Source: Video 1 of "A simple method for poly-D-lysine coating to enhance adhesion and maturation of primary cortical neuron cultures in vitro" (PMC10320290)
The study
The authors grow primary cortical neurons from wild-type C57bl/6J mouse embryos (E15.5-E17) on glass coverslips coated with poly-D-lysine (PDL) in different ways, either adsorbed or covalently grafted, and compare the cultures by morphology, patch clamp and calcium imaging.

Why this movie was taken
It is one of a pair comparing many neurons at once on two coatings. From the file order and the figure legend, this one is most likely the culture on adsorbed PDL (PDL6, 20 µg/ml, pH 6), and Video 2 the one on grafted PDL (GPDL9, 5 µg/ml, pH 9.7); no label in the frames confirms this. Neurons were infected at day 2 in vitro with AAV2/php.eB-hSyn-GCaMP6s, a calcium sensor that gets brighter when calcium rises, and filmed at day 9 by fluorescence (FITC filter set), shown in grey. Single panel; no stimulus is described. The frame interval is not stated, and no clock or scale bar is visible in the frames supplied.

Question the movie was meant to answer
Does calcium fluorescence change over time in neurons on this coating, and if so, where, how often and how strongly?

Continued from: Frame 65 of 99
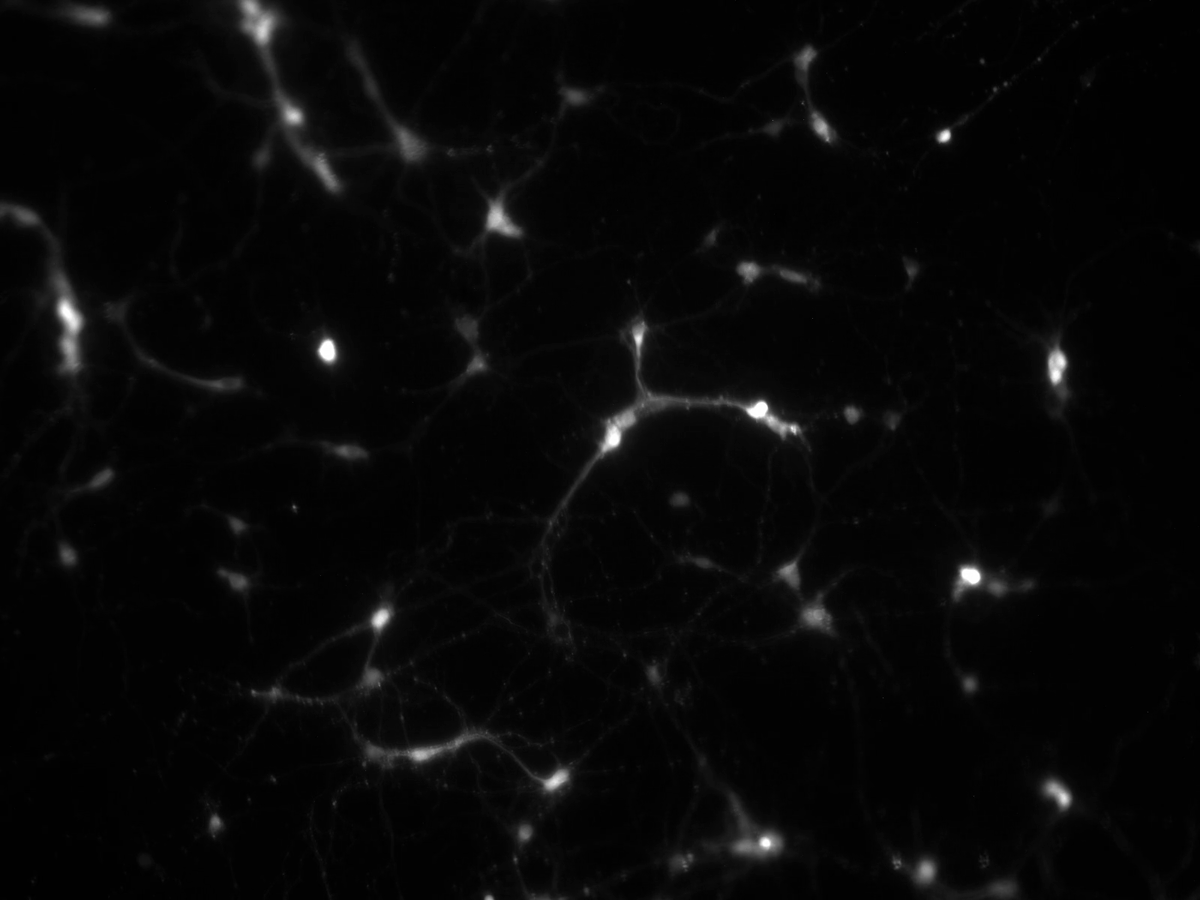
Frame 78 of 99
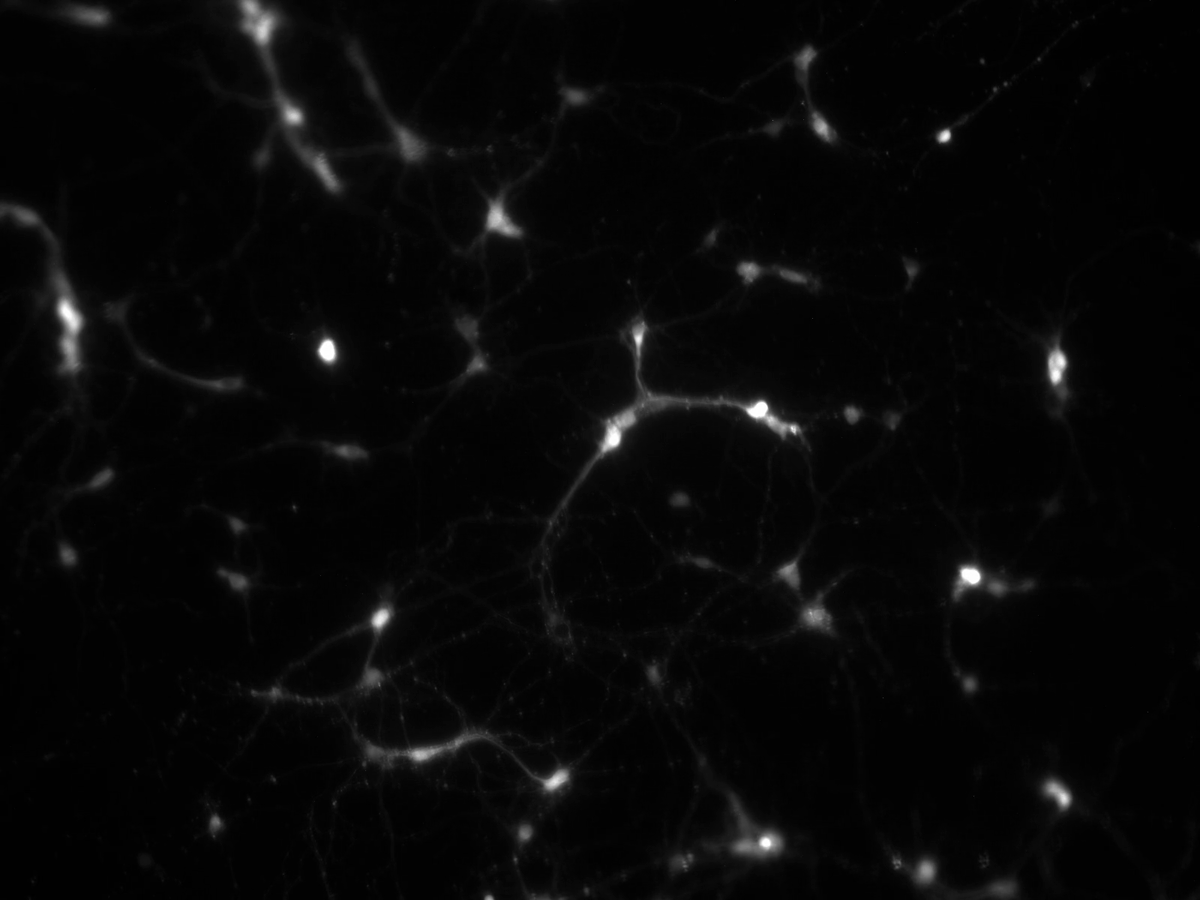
The thin process near the left edge finishes clearing its calcium. The faint curved neurite above the dim chain of cells, already fading at the last note, sinks further over the first few frames and is nearly lost in the background by the end, while neighbouring neurites keep their levels. A rise and fall confined to one process strengthens the case for a real calcium transient. Still, no soma lights up with it, so whether it carried spikes from an unseen cell or took in calcium locally remains open.

The first neuron has a small second-wind event: its lower soma rises by about a quarter over four or five frames, then returns to rest by the end. This is much weaker and slower in onset than the first flare, as expected from a few spikes. In the same frames a short stretch beside the bright somata at the left edge about doubles in brightness and starts to fade. The two sites lie far apart, so shared drive and coincidence cannot be told apart.

Near the end, the bright-cored soma at the lower edge gains a few per cent, too little to call firing. Most cells are quiet, and the network shows weak, scattered events without a burst. Weak synaptic drive, inhibition or long gaps between bursts could all explain this.

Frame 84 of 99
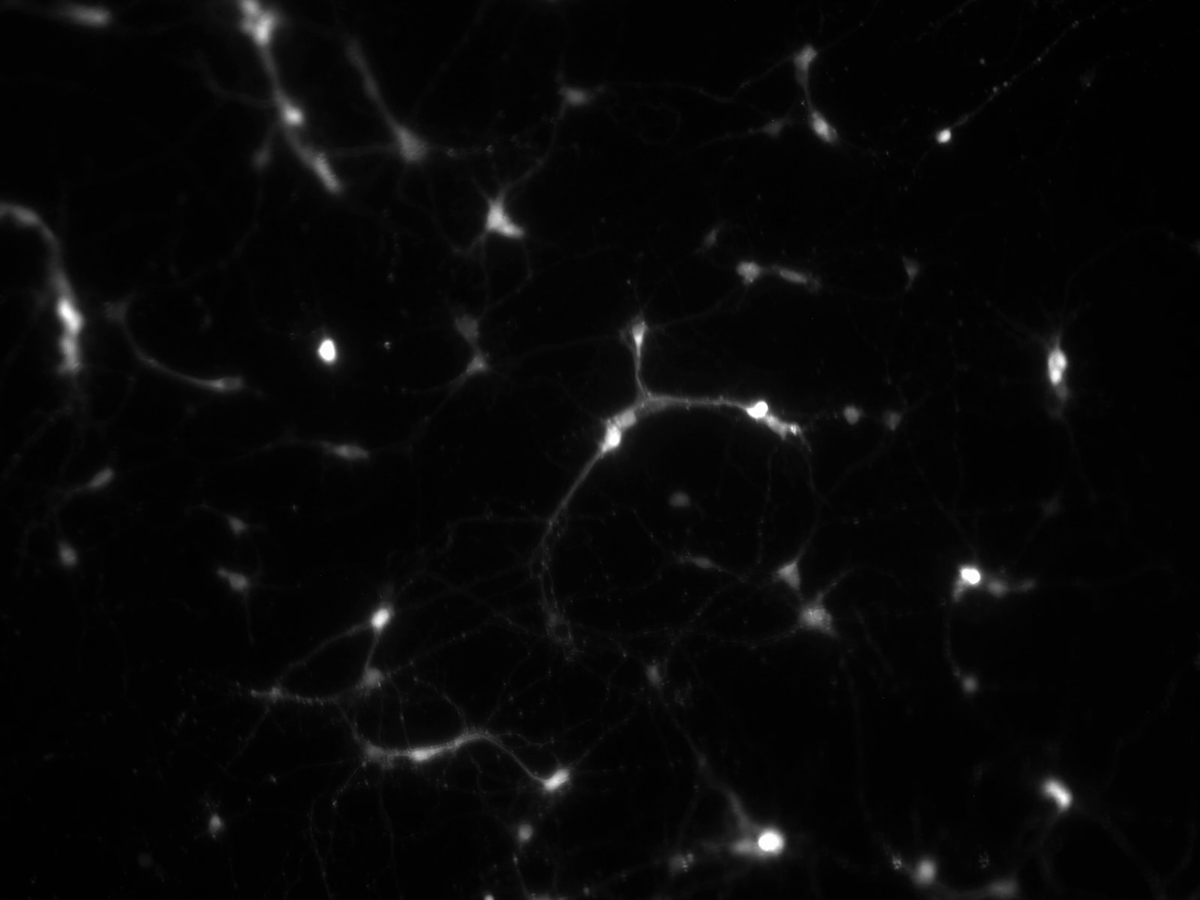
Several separate neurons fire within a few frames of each other, the first sign here of activity shared across the field. The strongest is the soma at the lower edge, beside the base of a thick ascending process: it rises over about three frames, its small bright core expands to fill a rounded cell body, and it has just passed its peak. As in the first neuron, this fits a spike burst opening voltage-gated calcium channels. The core was already near the display ceiling, so the rise may be larger than it looks, and a bright resting soma can evidently still be excitable.

The elongated soma near the lower-right corner brightens by about a third at almost the same time. The soma of the dim curved chain near the left edge rises by some 40 per cent, a small soma beyond the end of the bright chain by a similar amount, and a small spot beside the compact bright soma about triples. The first neuron's lower soma starts to rise as well.

Onsets are spread over about four frames and most somata stay steady, so this is loose, partial co-activation rather than a full network burst. Synaptic recruitment or a common input would explain the clustering; chance is possible but less likely with this many sites. The thick ascending process changes little, so calcium entry into it is not evident.

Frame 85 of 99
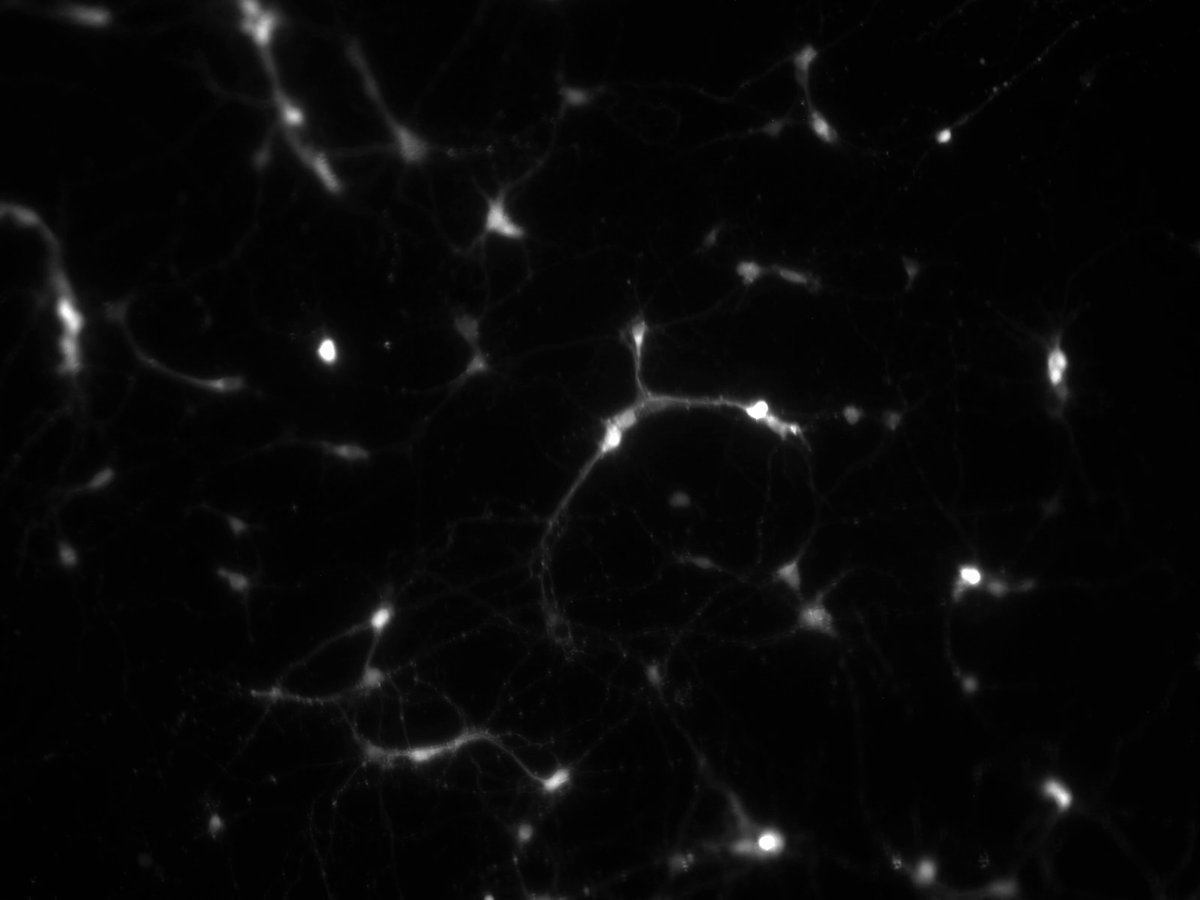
A connected part of the network now lights up together. Within this single interval the curved thick bundle, the neurites of the lower-left cluster and a soma within that cluster all brighten, the neurites by about a tenth and the soma by about a sixth, and the dim soma at the far end of the thick ascending process rises by about 14 per cent. The signal outlines processes over a long distance and shows no travelling front. This is expected of spikes, which cross such distances much faster than calcium diffuses. Shared synaptic drive onto several linked cells could do this, as could one neuron with a long arbor running through the bundle. A flash of the lamp would brighten everything, yet background and most other cells do not change.

The second neuron, at the lower edge, begins to clear its calcium: its saturated zone shrinks back toward a core, so pumps and exchangers probably outpace entry. The soma near the lower-right corner dims with it, while the curved-chain soma and the first neuron are still rising. The coordinated rise follows the first of these somatic bursts by about four frames. That order fits recruitment of a linked subset, but a common input reaching cells at different times would look the same. The thick ascending process itself shows no clear change.

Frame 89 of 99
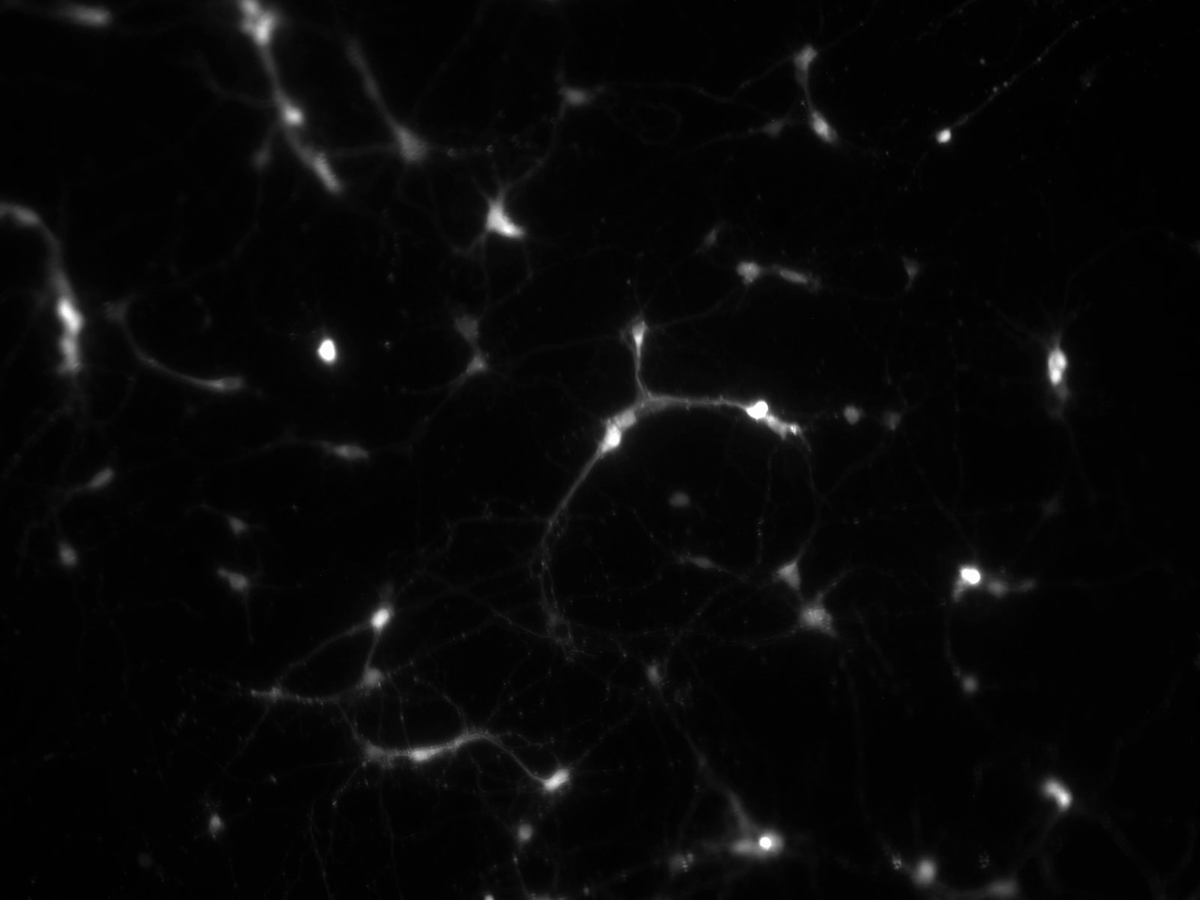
The first neuron is firing again, more weakly than before. Its lower soma climbs slowly, then jumps over the last two or so frames and regains a bright core along its lower edge, well short of its first flare. Through GCaMP6s this fits fewer spikes, although the peak may not have been reached yet. The rise is again concentrated in the lower soma while the attached body gains only a few per cent, which supports two touching cells. Its process at the top and its distant neurites toward the upper part of the field also brighten faintly, as they did in the first burst, so spikes probably reached them again.

The linked subset is already recovering. The curved bundle and the lower-left cluster hold for a frame and then lose roughly half or more of their gain, a shared fall that fits a single brief volley. The second neuron keeps clearing calcium, its saturated zone shrinking to a smaller core, and the soma near the lower-right corner fades too, so their events look like transients.

The first neuron therefore peaks last in this cluster of events. Its slow climb began before the subset lit up, so it is better described as loosely co-active than as a follower of any one cell; the lag is long for a direct synapse.

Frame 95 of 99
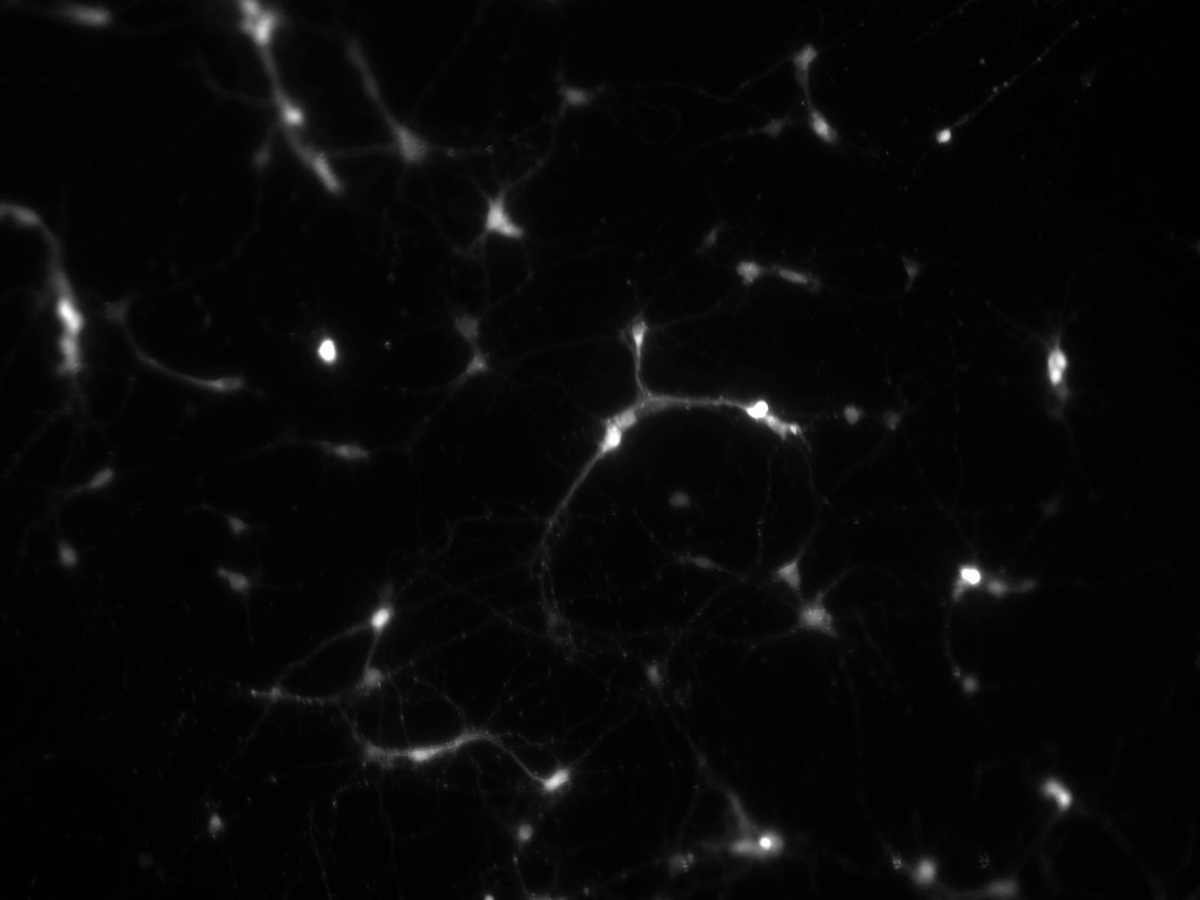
The first neuron is now clearing the calcium from its weaker burst. Its lower soma does not climb any higher, so the peak came at about the last note, and it then falls quickly. The bright core along the lower edge shrinks to a faint spot, and the lobe falls to roughly the level of the attached cell. It recovers in fewer frames than after the first flare, as expected if fewer spikes let in less calcium and if no repeat burst interrupts the decay. The attached soma again stays nearly level, further supporting two cells, and the neurites that brightened faintly return to rest.

The linked subset completes its recovery: the curved bundle and the lower-left cluster fall back almost to their earlier levels. The second neuron keeps a small bright core like the one it had before firing, and the soma near the lower-right corner is also close to rest.

Activity does not stop entirely. The small spot beside the compact bright soma brightens a second time and fades again, and the small soma beside the very bright cell near the right edge begins a slow rise. After the cluster of events the network thus returns toward rest, with only scattered, weak signals and no second shared burst.

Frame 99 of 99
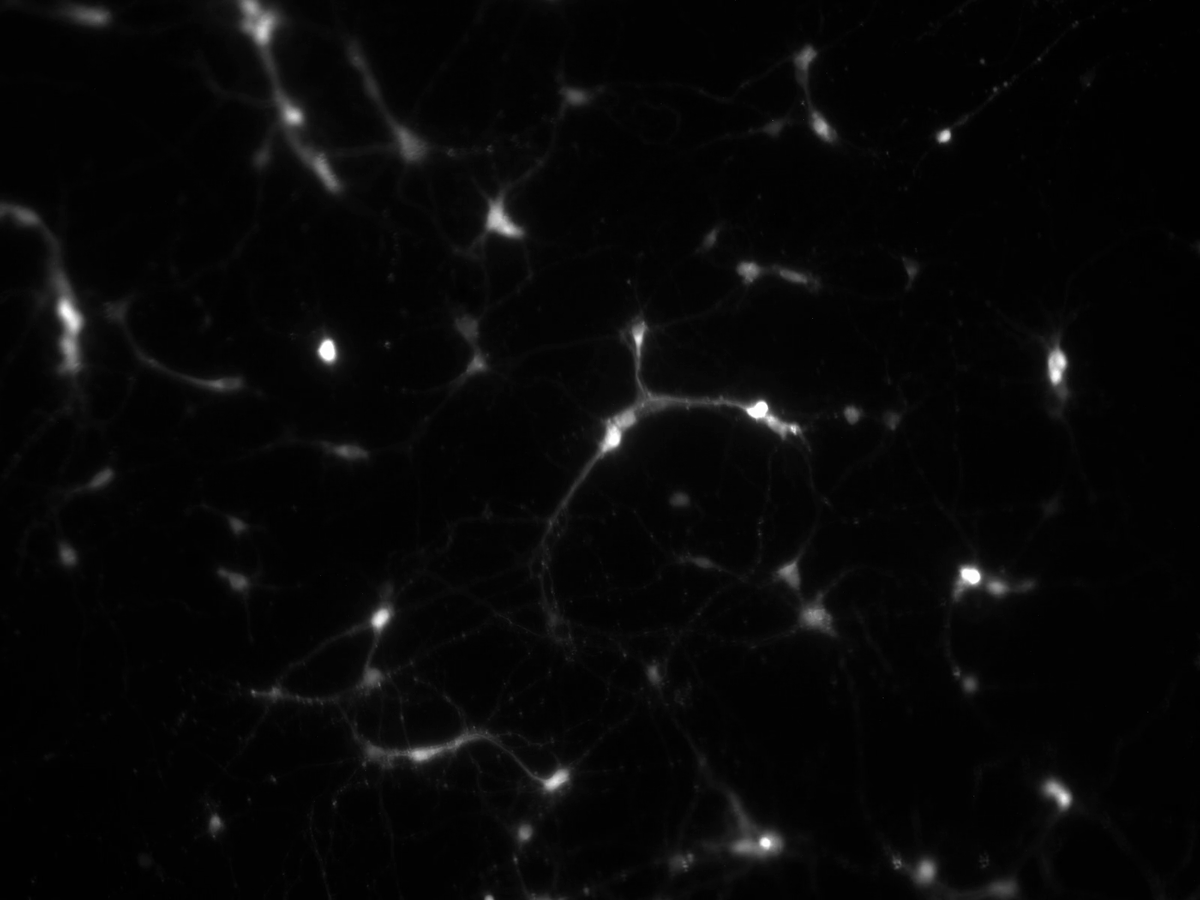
The network ends the movie mostly quiet, but not silent. The small soma beside the very bright cell near the right edge keeps brightening, up by more than a quarter over the interval, and is still rising in the last frame. This fits calcium entry in progress, either repeated spikes or a slower load, and the movie stops too early to tell which. The first neuron's lower soma dips and then steps up in the final frame, possibly the start of another small burst, while the attached cell stays level. The second neuron is back at its resting level, with its small bright core. The cells on the thick bundle are near rest, and the compact soma stays at the display ceiling, so its health remains undecided.

Over the whole movie, a minority of the neurons fired detectably. Most events were scattered, but one cluster joined several somata and lit a linked bundle and neurite cluster together, so some activity is shared. Calcium was cleared after almost every event, so these cells can fire and recover. Immature or weak synapses, inhibition, or long gaps between bursts could keep most of the field quiet, and single spikes may have been missed. Without the frame interval the firing rate stays unknown, and linking this activity to the coating requires comparison with the other culture.

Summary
Nine-day-old cortical neurons form a connected network in which spikes open voltage-gated calcium channels. GCaMP6s turns each burst into a fast rise and a slow fall, as pumps and exchangers remove the calcium and the sensor releases it. Times are frame numbers, since the interval is unknown.

The lower of two apparently touching somata flares at frames 12 to 13, with its distant neurites, fires again at frame 18, and recovers over the following frames. A dim soma has a small transient around frame 20 and a soma of the curved chain near the left edge one at frame 30. A thin process lights up alone at frames 58 to 67, and the first neuron has a weak event around frame 73. The main shared episode comes at frames 80 to 90: a soma at the lower edge and one near the lower-right corner peak at frames 83 to 84, the curved-chain soma at 85 to 86, a curved bundle and the lower-left cluster light up together at frame 85, and the first neuron peaks at 89 to 90. Most of this has faded by frame 95; one small soma near the right edge is still rising at frame 99.

Most of the field stays quiet, but activity is not purely isolated: one loose, partial co-activation involves a linked subset. Weak synapses, inhibition or long gaps between bursts could limit it.

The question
Yes: calcium fluorescence changes, in a minority of places. Roughly a quarter of the soma-sized regions rise by 8 per cent or more at least once. The strongest are the first neuron (nearly doubled) and the lower-edge soma, both with parts at the display ceiling; most others rise by 10 to 60 per cent. Frames 2, 13, 30, 85 and 89 show the contrast.

Frame 1 should not be used as baseline. It differs sharply from frame 2 and matches frame 99 best, so it is probably out of sequence.

The movie answers "whether" and "where"; rate needs the frame interval and strength needs unsaturated traces. In the companion movie, the same rough measure finds more active regions (about 18 of 29, against 14 of 60), more events (about 70 against 24) and larger peaks. This fits lower activity here, but each is one field, the coatings are inferred and the frame intervals may differ, so it does not establish a coating effect.

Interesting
1. A bundle and a neurite cluster brighten within one frame (84 to 85) and fade together, a few frames after the first somata fire. Confidence that this is real calcium is high, because background and most other cells do not change; its cause is open. Shared synaptic drive, or one neuron with a long arbor, could explain it. Faster imaging, synaptic blockers and tetrodotoxin would separate these.

2. The cell touching the first neuron changes by only a few per cent while its neighbour doubles (frames 12 to 19), and its top process brightens with little change in its neighbour (frames 38 to 43). I am fairly confident they are two cells without strong functional coupling. A nuclear stain would count cells; dye filling and paired patch clamp would test coupling.

3. Some signals are local: a process without a visible active soma (frames 58 to 67), a neurite-end swelling (rising at frames 15 to 17, fading until about 65) and an isolated spot (rising from frame 50). All brighten in place on structures already faintly visible, which argues against drifting debris. They could be axons from outside the field, varicosities or fragments that clear calcium slowly; confidence in which is low. Axon and dendrite staining and tetrodotoxin would help.

